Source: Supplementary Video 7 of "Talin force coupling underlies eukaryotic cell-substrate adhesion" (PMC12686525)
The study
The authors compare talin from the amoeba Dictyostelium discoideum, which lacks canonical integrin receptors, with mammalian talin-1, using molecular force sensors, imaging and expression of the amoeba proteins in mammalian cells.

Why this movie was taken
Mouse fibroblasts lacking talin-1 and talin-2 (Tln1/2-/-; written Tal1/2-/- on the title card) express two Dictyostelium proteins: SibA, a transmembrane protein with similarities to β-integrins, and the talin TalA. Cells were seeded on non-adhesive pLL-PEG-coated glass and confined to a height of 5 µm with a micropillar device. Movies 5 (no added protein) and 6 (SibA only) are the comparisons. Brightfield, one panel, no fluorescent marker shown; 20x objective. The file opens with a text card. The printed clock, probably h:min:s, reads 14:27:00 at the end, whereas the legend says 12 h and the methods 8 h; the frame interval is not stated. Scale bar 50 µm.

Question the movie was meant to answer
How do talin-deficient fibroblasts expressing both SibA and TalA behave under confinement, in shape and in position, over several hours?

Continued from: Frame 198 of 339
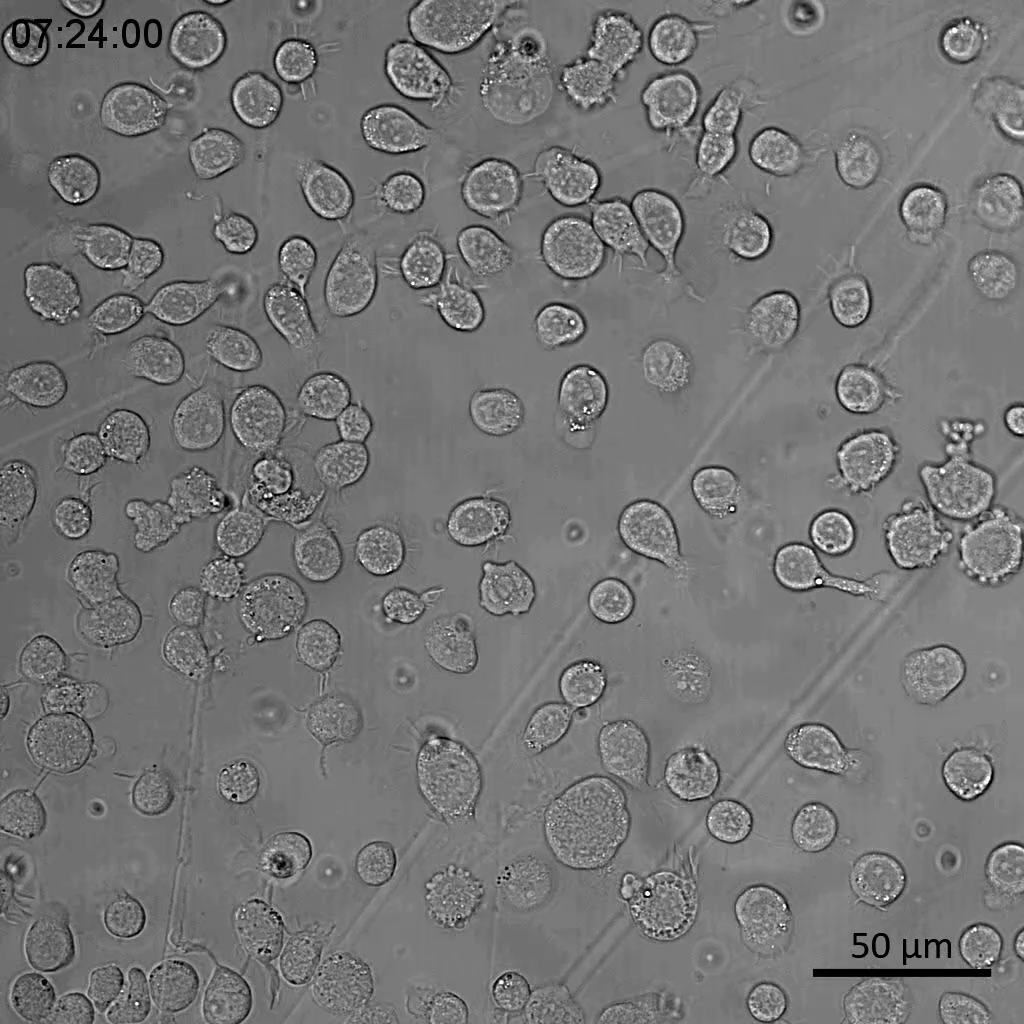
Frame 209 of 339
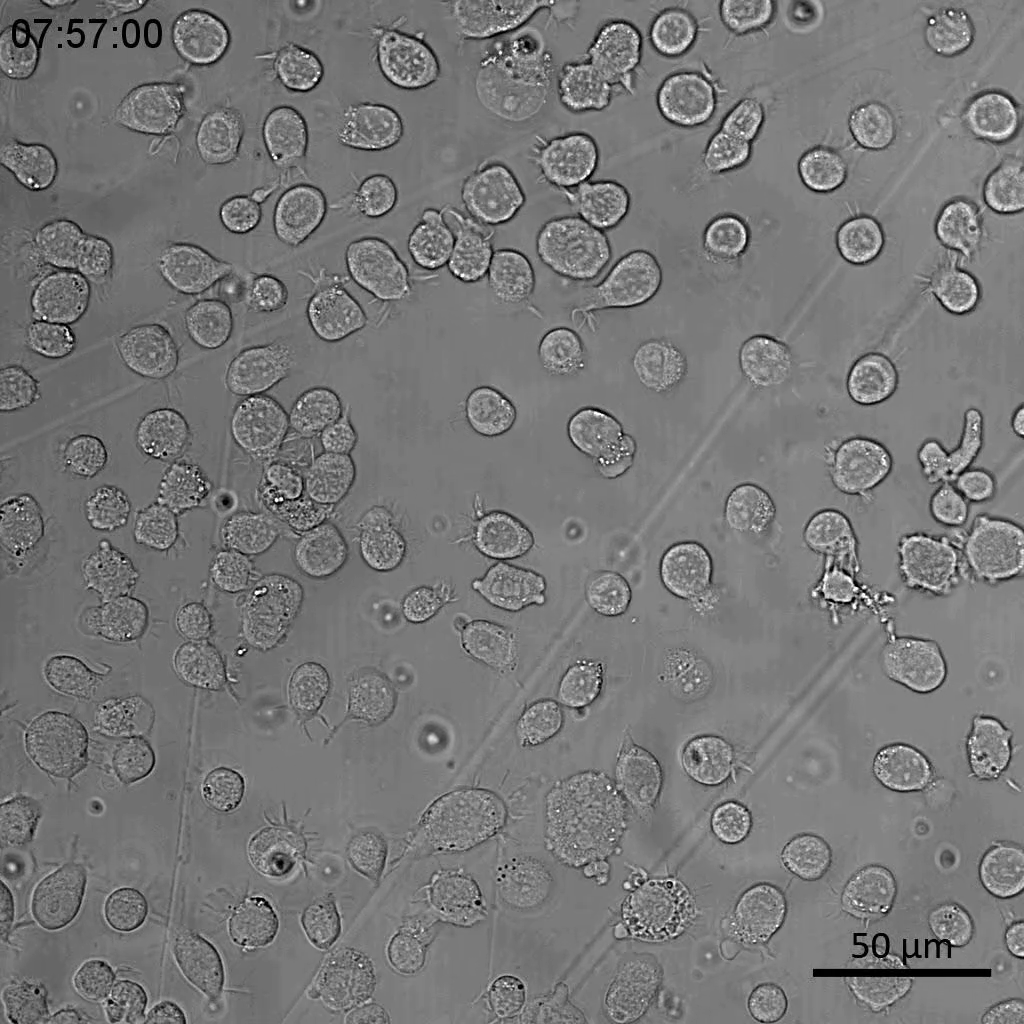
The system now shows that being polarised and fast does not protect a cell from death. The stalked cell, one of the fastest until now, keeps its stalk to 7:36, but by 7:39 it has collapsed into a shrunken body with beaded fragments. It looks apoptotic, probably from actomyosin contraction of a failing cytoskeleton, though brightfield cannot confirm this. The blebbing cell with the beaded outgrowth behaves differently: from about 7:45 it pinches into unequal lobes and ends as two small, smooth bodies beside a lobed rod. This could be an abnormal division or a partial fragmentation, and its outcome is still open.

The survivors keep travelling. The lower fast cell adds about 24 µm in 33 min, its tuft forward, and the teardrop cell about 14 µm. Above the gap, another teardrop cell swings its branched process to one side and its body follows, so the process steers, consistent with front traction.

One nearby blebbing cell smooths, roughens and smooths again undivided, so its blebbing need not signal mitosis or death.

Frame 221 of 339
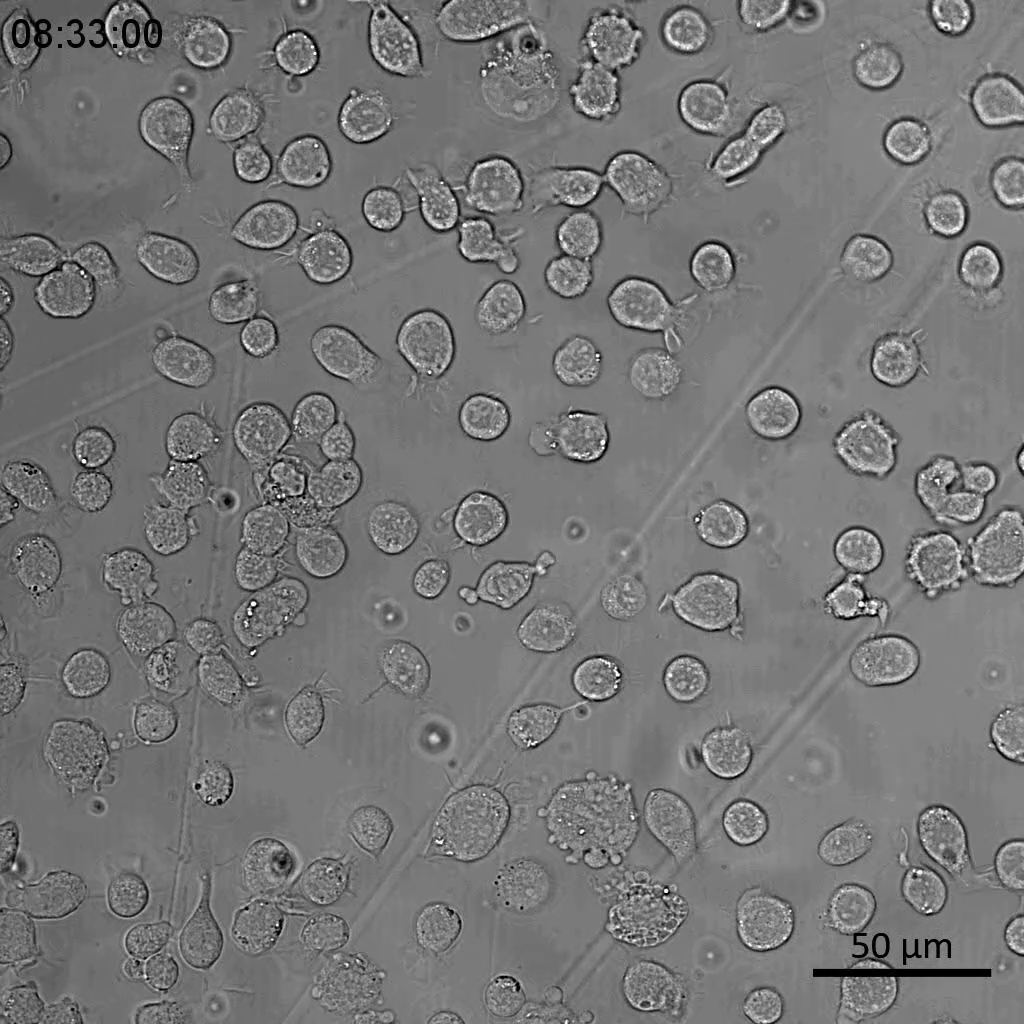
The cells here can rebuild their front and reverse course, which strengthens the case that the process-bearing end sets direction. The teardrop cell above the gap creeps about 8 µm toward its branched process, loses it and rounds by 8:15, then grows a new one on the opposite flank and moves about 10 µm back. Actin assembly has probably shifted to the new side, with the body following through traction or friction. To the right, two touching cells slide past each other. One, tapered end forward at 8:09, covers about 22 µm in 36 min, while its neighbour moves about 12 µm the other way, so contact does not lock them together.

Widespread blebbing still yields little travel: the largest blebbing cell grows bigger lobes in place, undivided.

The collapsed stalked cell stays shrunken, supporting death. The cell that pinched into unequal lobes does not shrink in the same way: its rod shortens into a larger, lobed body that keeps changing shape beside smaller smooth ones, which favours an abnormal division over outright apoptosis.

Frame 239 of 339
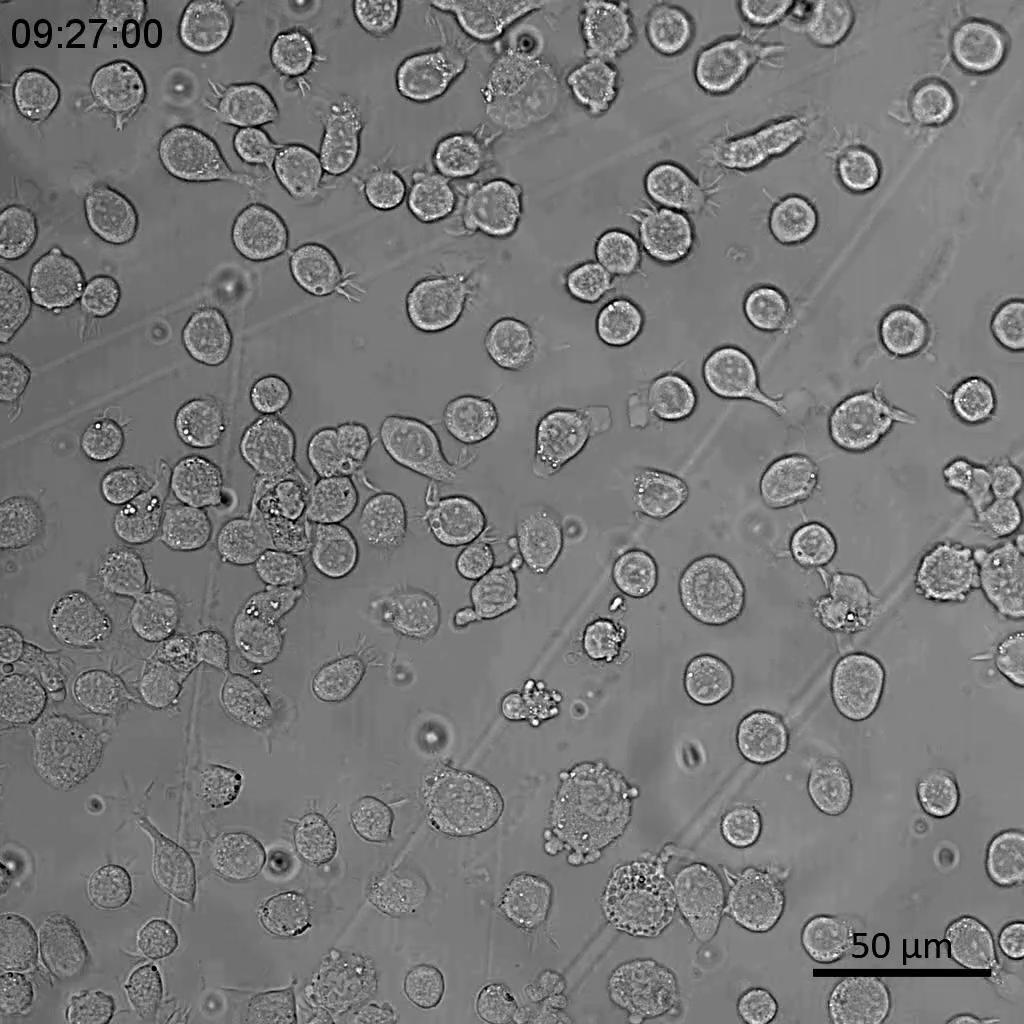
The cells switch between a travelling and a stalled state, and loss of the polarised front accompanies the stall. One cell right of the gap advances about 18 µm behind a broad veil by 9:00, then rounds up with a few blebs at 9:09 and barely moves, even as spikes return. Actin probably stopped pushing at one side while cortical tension dominated. Nearby, the fork-fronted cell moves about 31 µm process-first in 54 min, its two prongs giving way to a single stalk, as if one contact was released and the other kept. The lower-left stalked cell also travels stalk-first, about 20 µm. Both fit front traction, but SibA–TalA remains unproven.

The two-lobed cell bears processes at both ends and moves little, perhaps because opposing fronts cancel.

Two neighbouring cells below the centre, intact at 9:09, roughen by 9:18; by 9:27 one is a cluster of beads and the other a shrunken body with fragments, probably apoptosis. The largest blebbing cell remains in place, undivided.

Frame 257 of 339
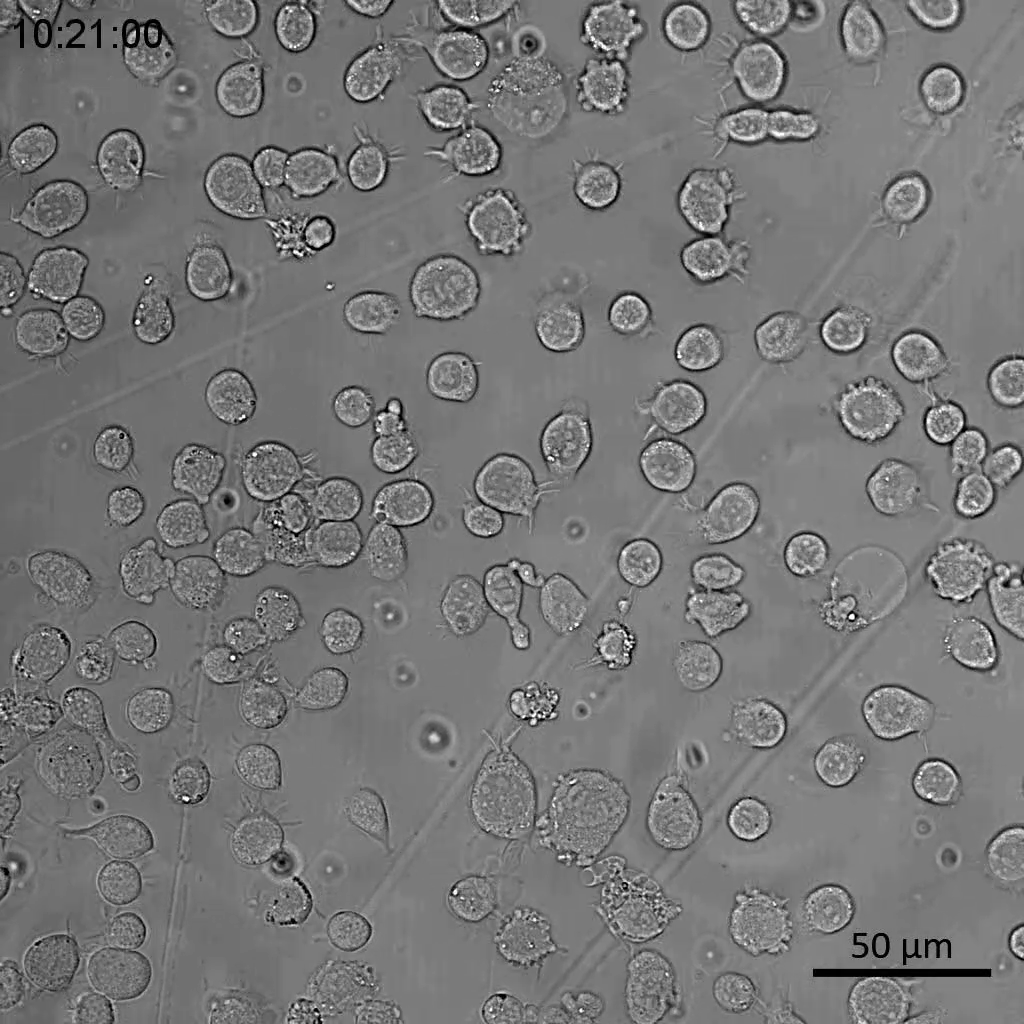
Cells are pulling contacts apart and re-aiming their fronts. Above the centre, two small touching cells stretch a shared neck at 9:54–10:03, each tapering toward the other. The neck has parted by 10:12, and they end about 37 µm apart, both rounded. Opposed traction would explain this, though cortical recoil could help.

The single-stalked traveller advances stalk-first, loses the stalk, then curves onward with fine processes appearing near its new leading side. Its net displacement is about 40 µm in 54 min, so one long process is not required for travel; grip or friction must act elsewhere too.

A nearby cell shifts its processes around its edge but stays put. The two-pronged cell to the right loses its prongs and blebs all around in place, probably as cortical tension becomes unpolarised.

A large smooth disc turns lumpy, then by 10:21 is replaced by two touching bodies, probably a division. Near it, the shrunken remains of the stalked cell that collapsed at 7:39, still carrying its bright granule, swell a clear, closed balloon from about 15 µm at 9:45 to over 20 µm by 10:21. This looks like late loss of volume control in a dead cell whose membrane still holds a seal.

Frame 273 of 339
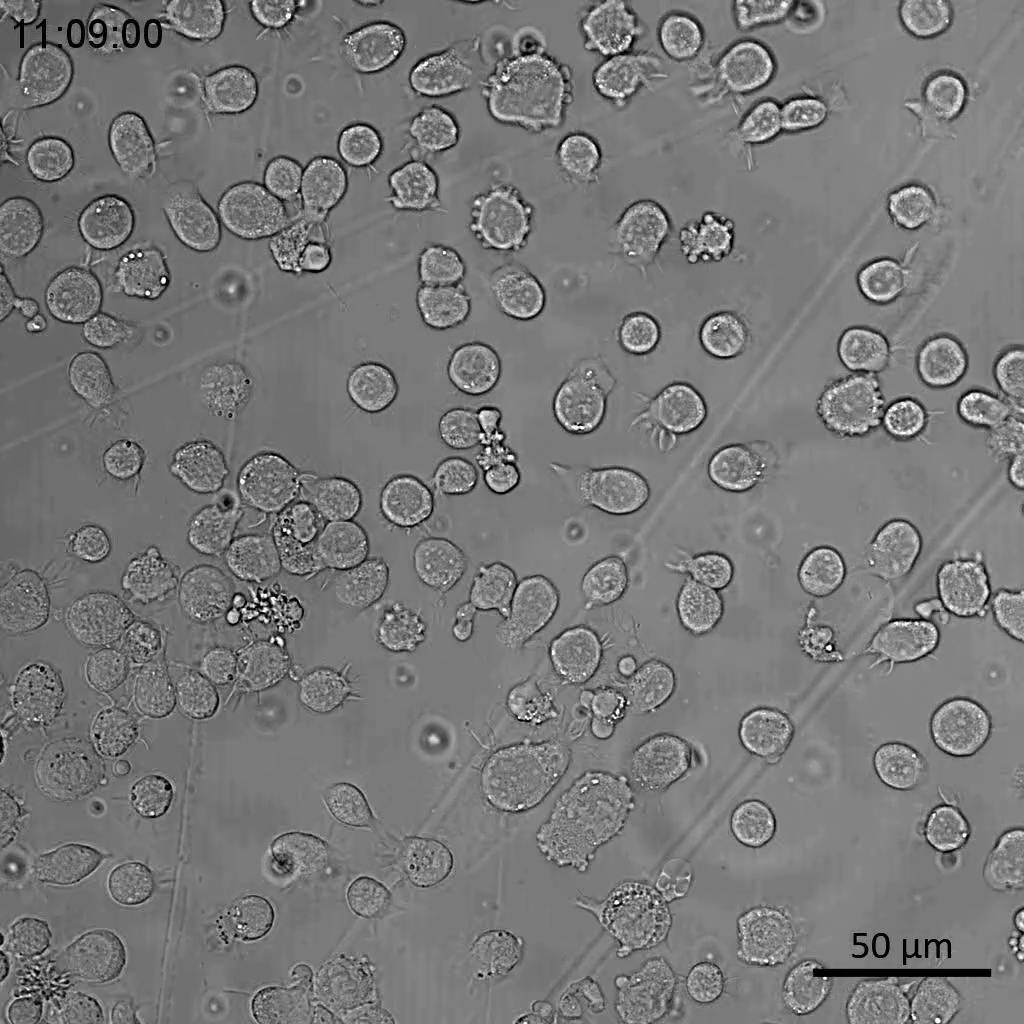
The system pairs fast polarised travel with continuing division and death. The single-stalked cell right of centre covers about 33 µm in 48 min (roughly 40 µm/h), keeping its branched, tapered end forward, which again fits front traction. To its left, two neighbours part: the larger moves about 23 µm in 33 min, the smaller more slowly the opposite way. Many rounded cells stay near their starting places.

A large, nearly stationary disc shows a clear division: blebs appear at its margin, a furrow cuts it into an hourglass at 11:00, and two touching cells remain by 11:09. Blebbing at its two ends probably vents cytoplasmic pressure as the equator contracts, which needs no travel.

Mobility gives no protection: a cell still spiky at 11:00 is a beaded, shrunken body by 11:09, and another beads by 11:00, both probably apoptotic. Near the top, a swollen, partly clear cell regains a firm, blebbing margin by 11:00, so swelling alone does not prove death. The right-hand balloon keeps a faint rim beside its granular remains, even as travelling cells press against it, so its membrane has probably not ruptured.

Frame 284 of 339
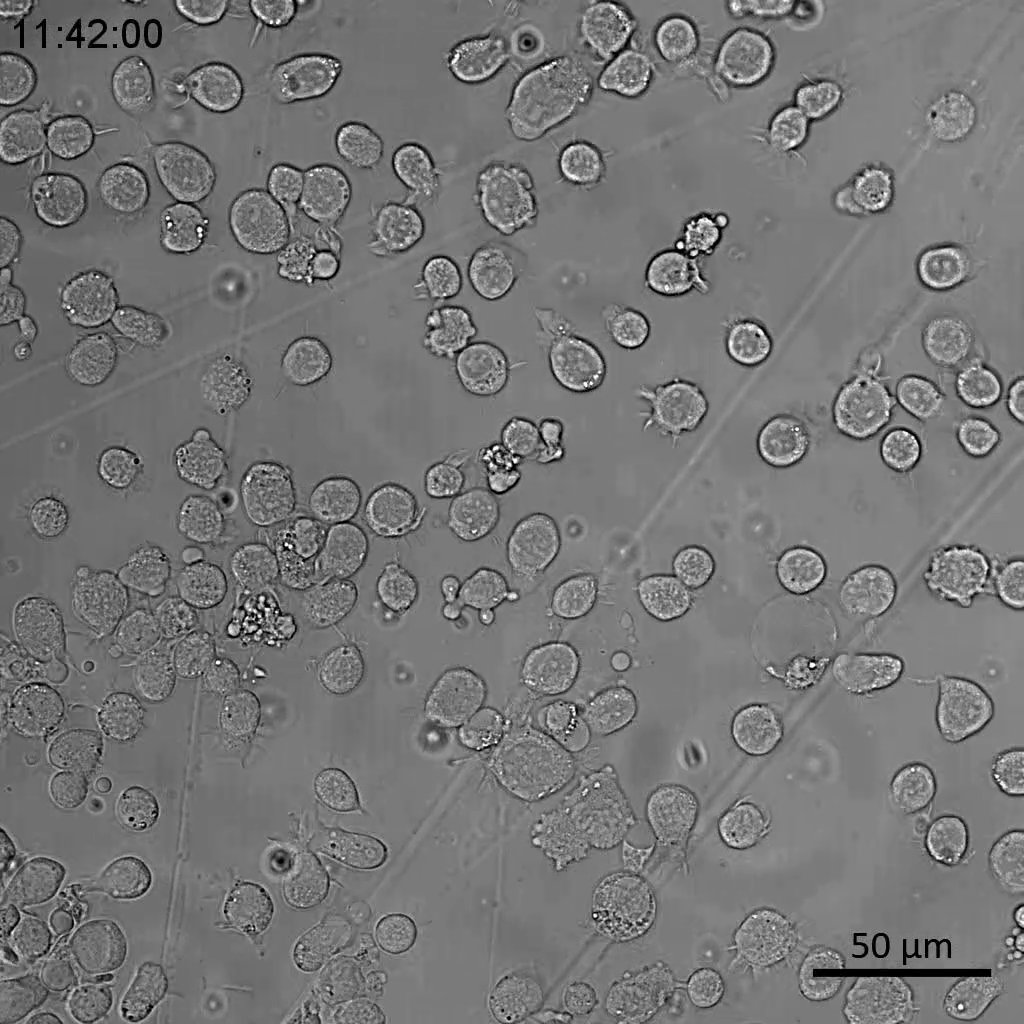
The surviving cells keep travelling, and some change contrast without dying. On the right, two process-bearing cells lose their crisp margins and become pale, granular discs, one by 11:15 and the other, which still had a veil at 11:30, by 11:36. Neighbours stay sharp, so the focus of the whole field has not shifted. Both keep their size and granular interior, unlike the shrunken, beaded bodies of dying cells, and a similar pale disc near the gap regained its margin between 8:09 and 8:33. A temporary change in cell height or edge contact is therefore more likely than rupture. Nearby, the clear balloon on the shrunken remains widens to about 24 µm, fitting continued swelling of a dead cell with a sealed membrane.

One cell near these moves steadily for about 17 µm, its veil and spikes mostly leading, again fitting front traction. The tapered traveller right of centre adds about 27 µm, ending as a smooth oval, so its long front was not needed at every moment.

A spiky cell instead blebs at 11:15, then regrows processes on successive sides with little travel: protrusion without stable polarity. The large blebbing cell near the top smooths and elongates undivided, so its cortical pressure is reversible.

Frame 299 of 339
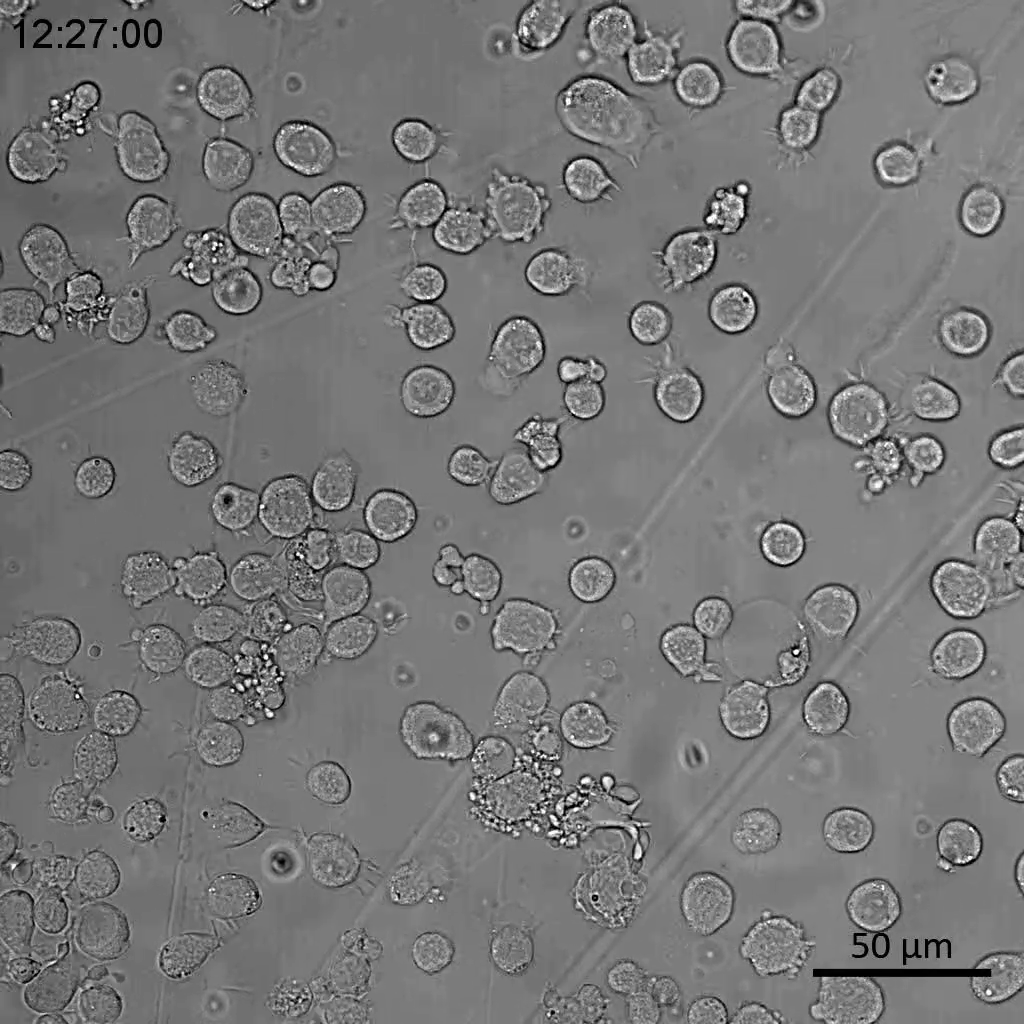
Cell death now accelerates, while surviving cells keep crawling. A small disc beside the large spiky cell, smooth at 11:42, is a cluster of beads by 11:51–11:54. Three cells in the upper left fragment within minutes of each other, two by 12:00 and one by 12:03, and two large, flat neighbours below the centre break into coronas of beads together at 12:09. This favours apoptosis-like contraction and fragmentation, perhaps from long confinement or poor anchorage, but brightfield cannot identify the cause. The two pale discs on the right regain crisp margins, and the lower one blebs and forms a veil again, so both are alive.

Above the upper disc, one rounded cell travels about 19 µm in 45 min. A veil or spikes mostly face its path, again fitting a protrusive front, but this cannot separate SibA–TalA grip from friction. The large blebbing cell at the right smooths by 12:27, undivided.

